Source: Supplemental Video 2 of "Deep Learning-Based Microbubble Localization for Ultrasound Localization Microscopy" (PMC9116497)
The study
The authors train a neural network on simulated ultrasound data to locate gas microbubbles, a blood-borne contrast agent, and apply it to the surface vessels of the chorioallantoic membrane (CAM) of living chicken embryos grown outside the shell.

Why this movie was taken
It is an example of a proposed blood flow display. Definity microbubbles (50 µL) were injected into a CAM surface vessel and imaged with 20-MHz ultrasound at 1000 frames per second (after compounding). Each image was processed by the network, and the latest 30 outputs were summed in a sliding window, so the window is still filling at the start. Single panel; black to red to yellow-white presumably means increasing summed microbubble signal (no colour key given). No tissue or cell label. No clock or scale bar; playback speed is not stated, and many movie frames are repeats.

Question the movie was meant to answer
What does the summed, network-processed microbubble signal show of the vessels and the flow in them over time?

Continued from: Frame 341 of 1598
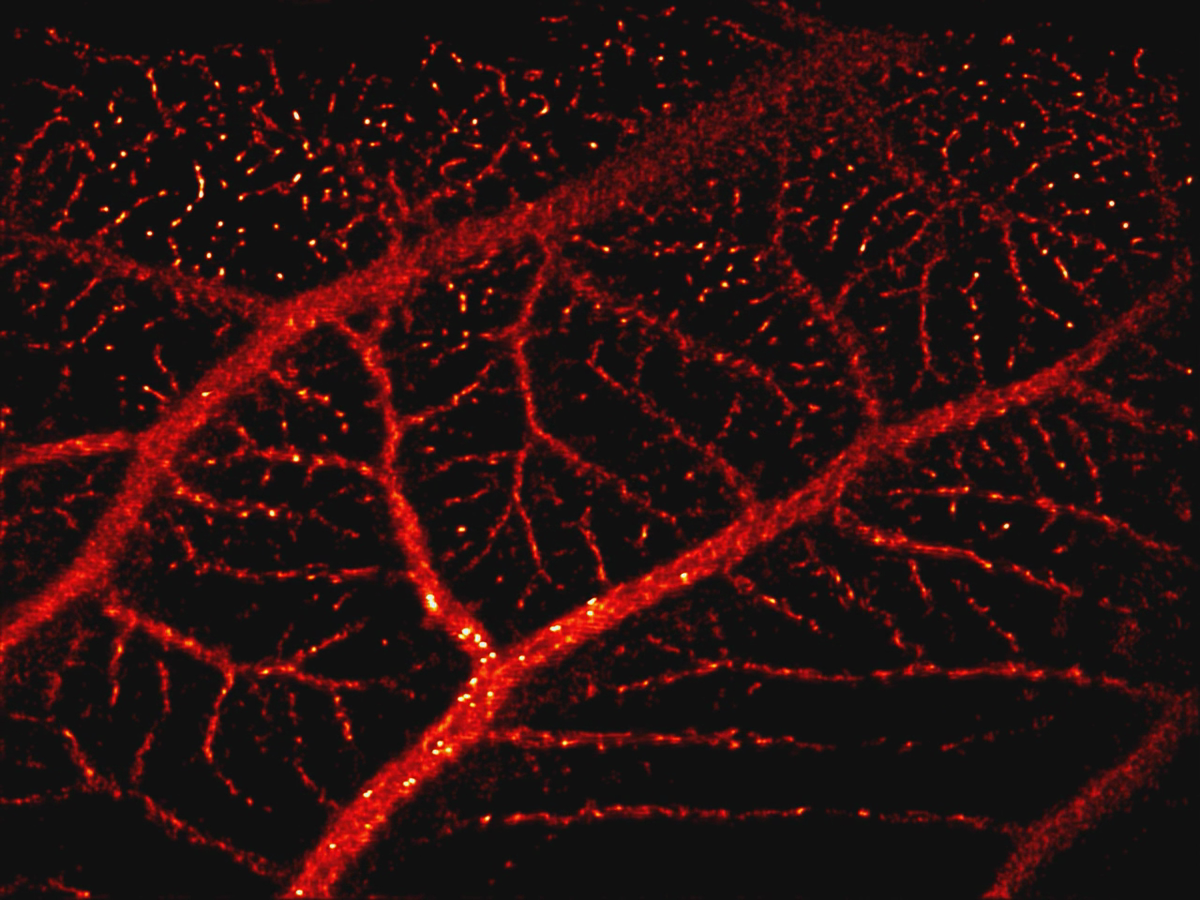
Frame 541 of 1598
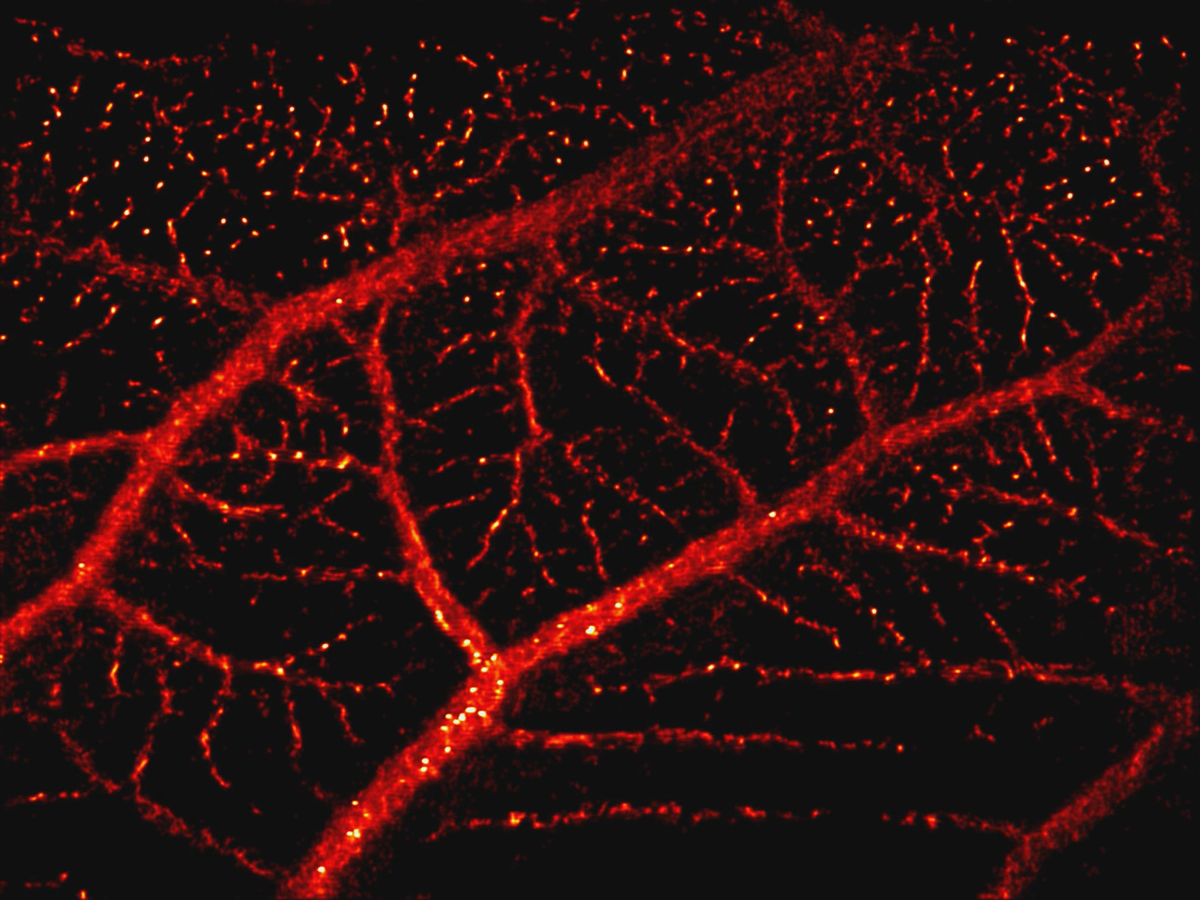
Blood flow runs through its fast phase and then eases. Speckle in the unprocessed images shows the wide vessel's upper side branch peaking about midway through these frames, then losing nearly half its speed by their end. The display agrees: plexus dots are fewest early and then multiply, the curved vessel becomes grainier and gains isolated strong spots, some of its side branches break into beads, and the lower-right vessel turns from a diffuse band into a narrower, denser one. This is probably the next diastole setting in, although single plexus dots and streaks change patchily.

Blood keeps draining through the forked vessel, and the thicker arm looks like a real source. Strong spots gather on that arm just above the fork, and others cluster in the junction and upper trunk. Individual bubbles cannot be matched.

Fine branches of the curved vessel and thin arm alternate without clearly joining, the interleaving that in the CAM feeds blood through capillaries between arterioles and venules. A small vessel beyond the curved vessel lines up with the thin arm's end and carries blood toward it, favouring a crossing.

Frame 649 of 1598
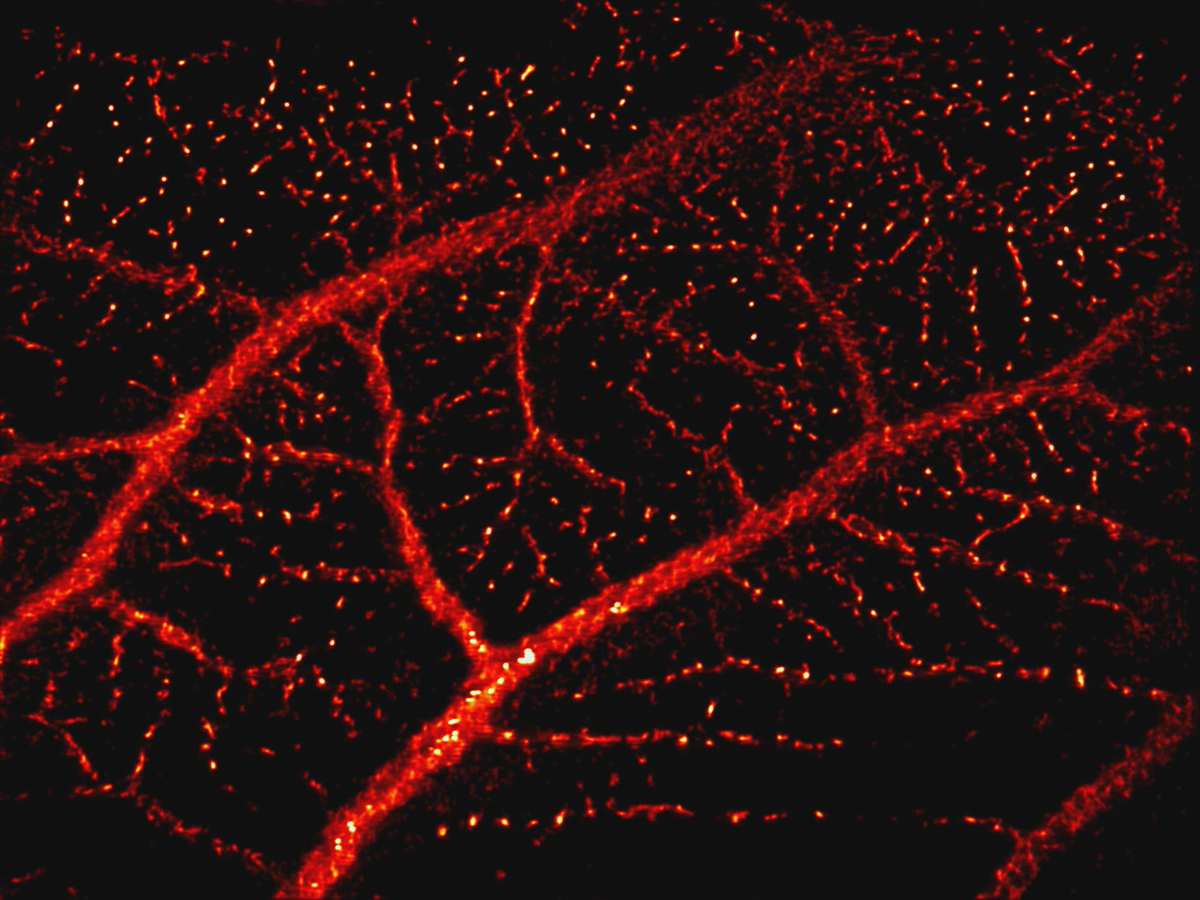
Blood in the small vessels has slowed again, this time more clearly: twigs off the curved vessel's lower branch break from continuous lines into beads, and many plexus streaks shrink to separate bright dots. This second slow phase follows the first by about 400 ms, which favours pulsatile flow. Fewer detected bubbles could add to the beading, but speckle in the unprocessed images slows as well.

The forked vessel keeps draining. On the thicker arm, a group of strong spots gathers toward the fork and bunches there, while spots on the thin arm close on the junction. Older spots move out along the trunk, and new ones fill behind them. The tight bunching fits bubbles approaching slowly, though individual bubbles cannot be matched.

The large arteries slow with the rest. By the end, the wide vessel across the trunk is coarse and grainy, its long side branch is beaded and the curved vessel's broad end is at its most granular, as the plexus stays dotted. Flow is at or close to its minimum, and the next pulse has not yet visibly arrived.

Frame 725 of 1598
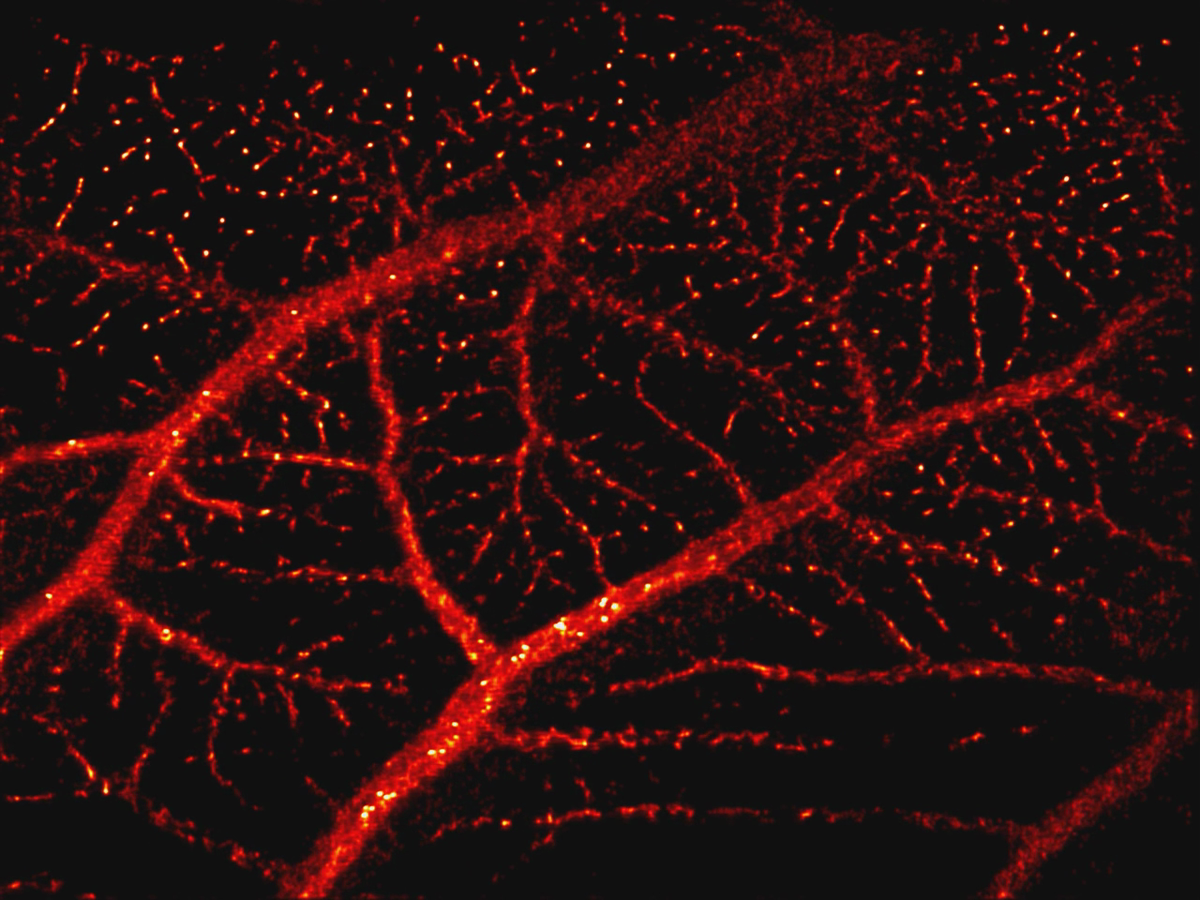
Blood speeds up again, arterial side first, so the slow-fast swing now repeats, about 390 ms after the previous recovery, and pulsatile flow driven by the heartbeat is the likeliest explanation. The curved vessel's broad end turns diffuse first, and the wide vessel across the trunk follows. The twigs of the curved vessel's lower branch then link from beads into continuous lines.

The wide vessel across the trunk now also looks arterial. Its long side branch fuses into a line first near that vessel and only later toward the fork, as expected of a pulse travelling outward into a narrowing arteriole, and speckle in that branch moves the same way.

Small tributaries of the thicker arm become continuous late, suggesting that faster flow has reached the venules through parts of the plexus. Other capillary beds stay dotted, so recovery is patchy. Strong spots still gather on the thicker arm above the fork and are renewed down the trunk, fitting continued venous drainage, but individual bubbles cannot be followed.

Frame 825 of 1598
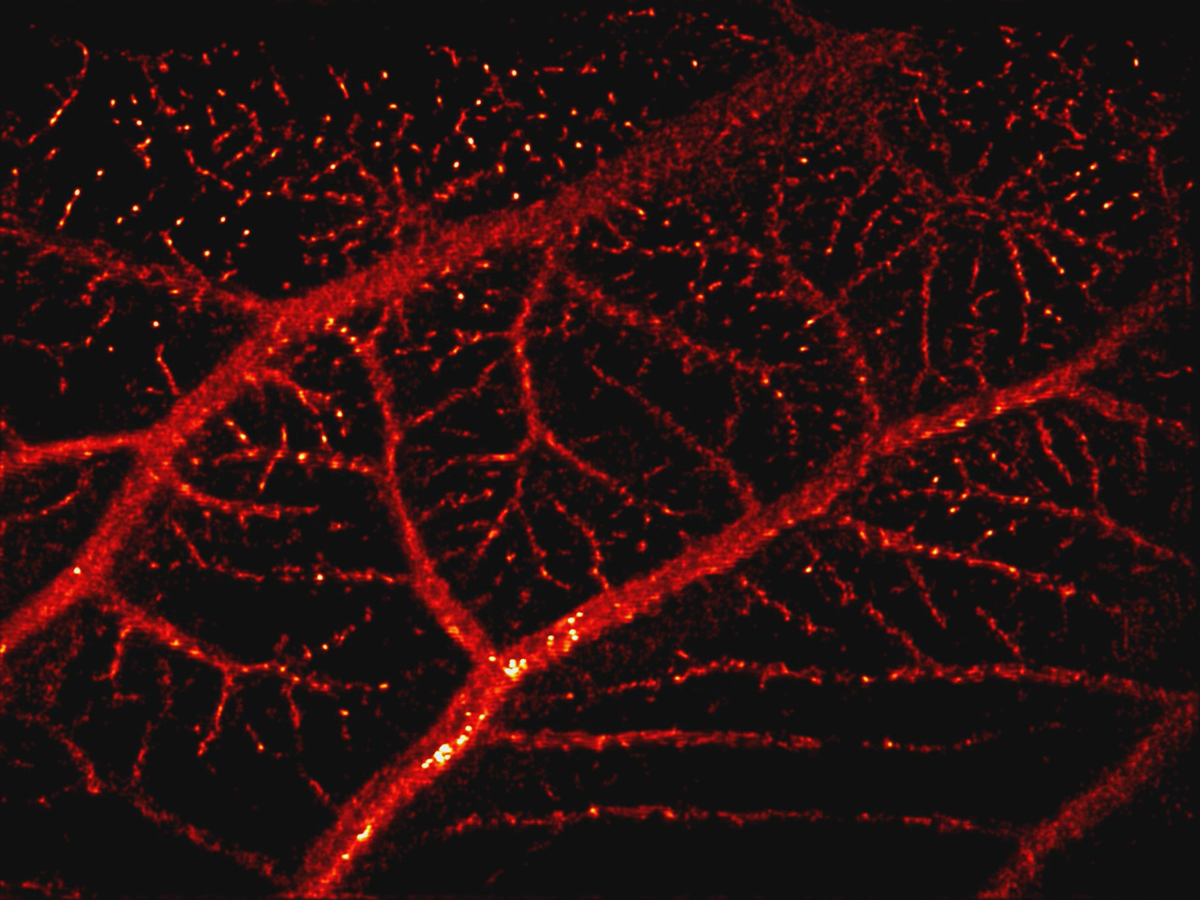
The faster phase of blood flow now spreads further through the membrane and reaches the probable venous side. The curved vessel loses its last grain and strong spots and stays evenly diffuse, and its lower-branch twigs hold as lines. Near its broad end, scattered dots link into spokes around a fine vessel leading back toward it, probably an arteriole feeding a fan of smaller vessels, though fan-shaped venules could look similar.

A small side vessel of the trunk, just below the fork, fills progressively from beads into a line, and the thin arm turns smoother, as expected if the pulse is now quickening drainage. Plexus beds farther from the large vessels keep many dots, so the speed-up is still uneven.

Strong spots just above the fork on the thin arm come and clear, while others gather tightly at the junction and down the trunk. Bubbles may slow where the two streams meet, but repeated passage along one path would look alike.

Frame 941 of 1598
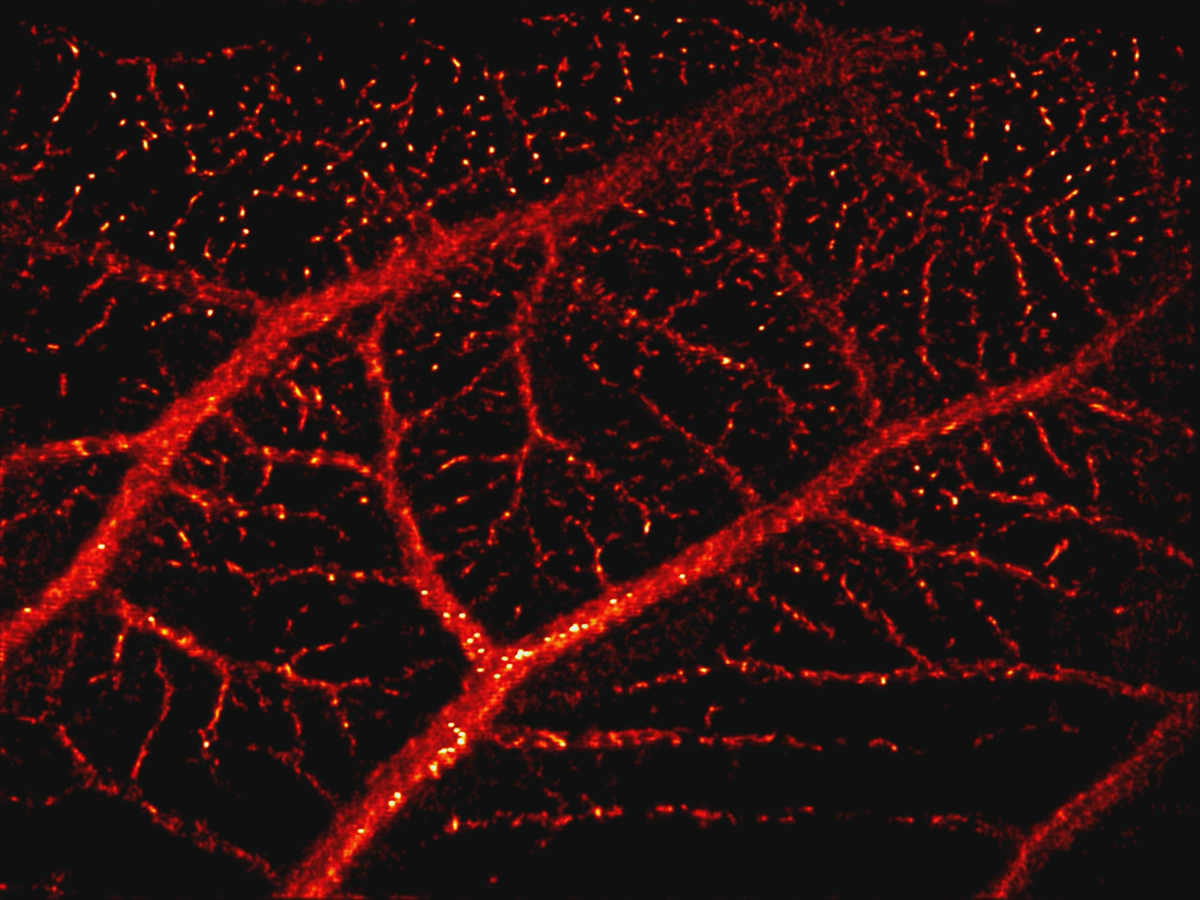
Blood flow eases again in the small vessels, probably the start of another diastole. The twig from the curved vessel's lower branch side, continuous at first, breaks into short segments, and the spokes near the broad end separate into dots and brief streaks. The wide vessel across the trunk becomes coarser, while the curved vessel stays mostly diffuse. Speckle in the wide vessel's two long side branches slows by roughly a third to a half, so this is real slowing, although fewer detected bubbles could add to the beading.

The long tributary entering the trunk just below the fork also loses speed, from a later peak than those arterial branches, and fragments. Such a delay would fit pressure reaching venules through the capillary plexus. A tributary of the thin arm becomes more continuous toward that arm, while another fills briefly and then thins into beads, so small venules vary.

Strong spots now line the thin arm just above the fork, where there were almost none, while others persist on the thicker arm and in the trunk. Both arms probably still supply the confluence.

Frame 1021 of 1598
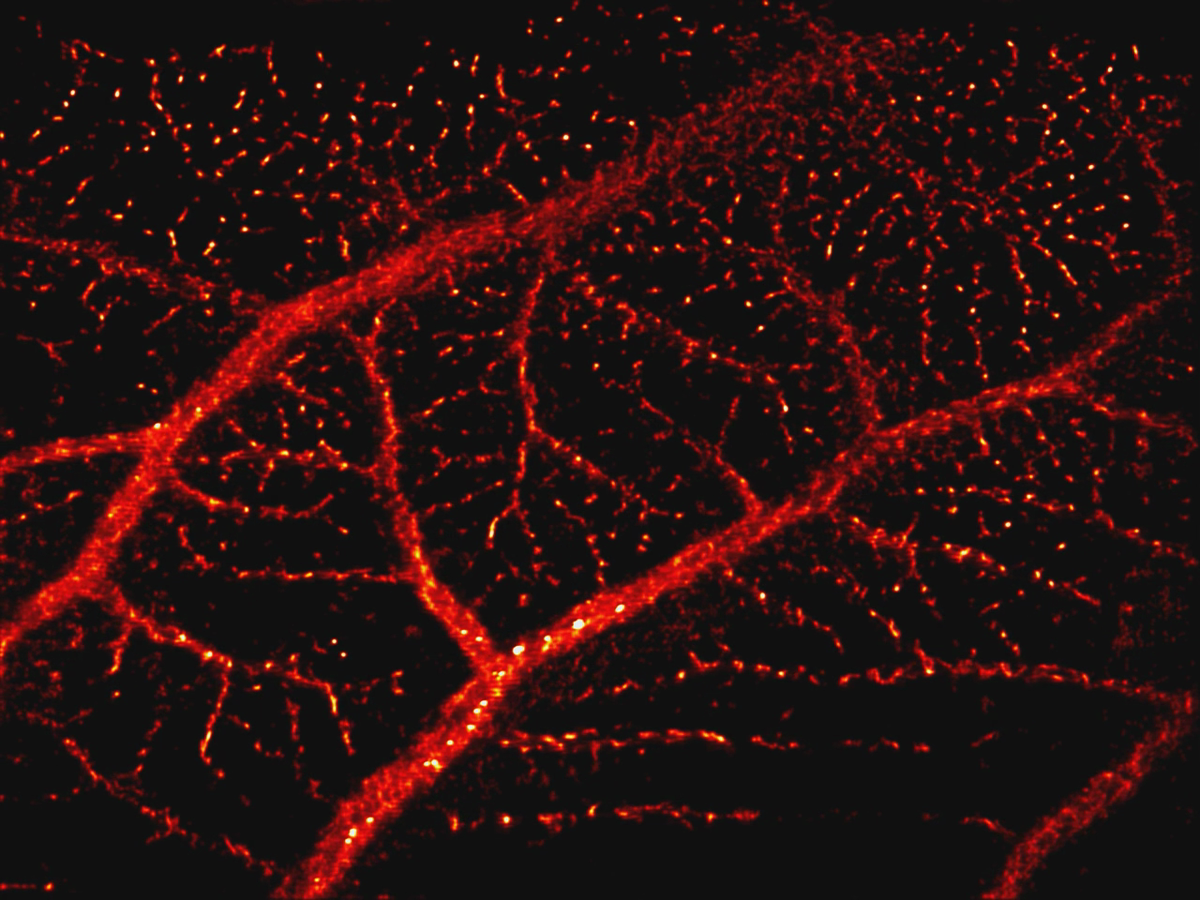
Blood in the small vessels keeps slowing, as expected if diastole deepens. Plexus streaks above the curved vessel and in the fan near its broad end shorten into separate dots, and several thicker-arm tributaries break into beads. Strong spots return to the curved vessel where its side branch leaves, but they lay there during faster flow too, so they do not report speed.

The change is not uniform. Beside the curved vessel's lower branch, one twig fades from a line while its neighbour fills toward its tip. A beaded tributary of the thin arm becomes nearly continuous up to that arm. Late venous flow could explain the tributary, but chance probably matters too: these narrow vessels hold few bubbles, so 30 ms samples each unevenly.

Strong spots on the thin arm largely clear as others crowd the junction, then thin out there and spread along the trunk. This again fits drainage through the confluence. Spots on the thicker arm above the fork keep being renewed, suggesting it still supplies bubbles.

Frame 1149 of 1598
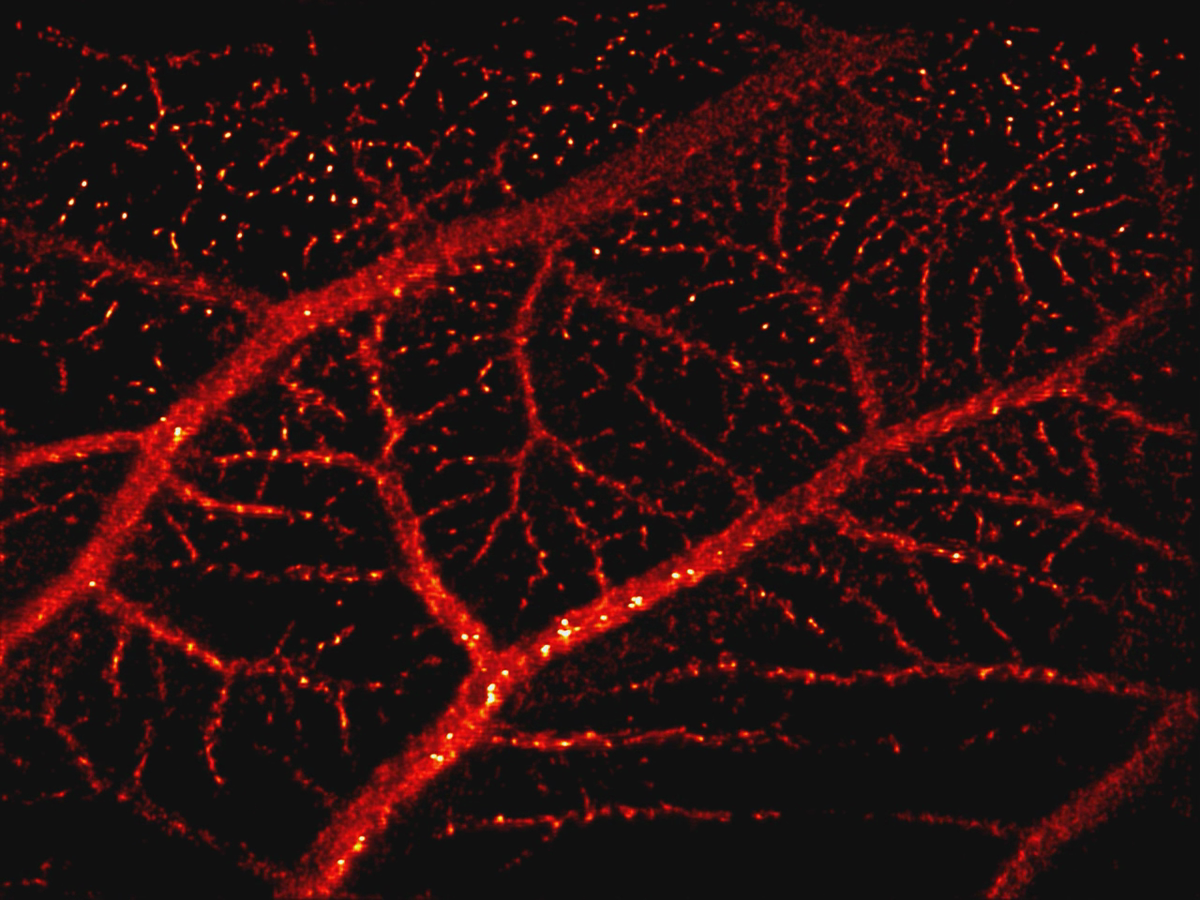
Blood passes through its slowest phase and then speeds up for a third time. Slow points now recur about every 400 ms, or roughly 150 beats per minute, which strengthens the case for a heartbeat; 2-3 Hz pulsation has been reported in CAM vessels (PMC10461750). At first the curved vessel and the wide vessel across the trunk narrow and turn grainy, and their twigs break into beads. The curved vessel's broad end then turns diffuse, and the wide vessel follows. Only later do their twigs, and the long branch toward the fork, link into lines. That order again fits a pulse arriving through arteries. The fan's spokes relink last, below a faint band from the broad end, supporting an arteriolar feed. Many plexus dots remain, so capillary recovery is still partial.

On the probable venous side, a tight cluster on the thin arm just above the fork clears quickly, and thicker-arm tributaries become continuous late. Strong spots appear on the curved vessel near its side branch, then lie slightly closer to it, weakly supporting flow away from the broad end.

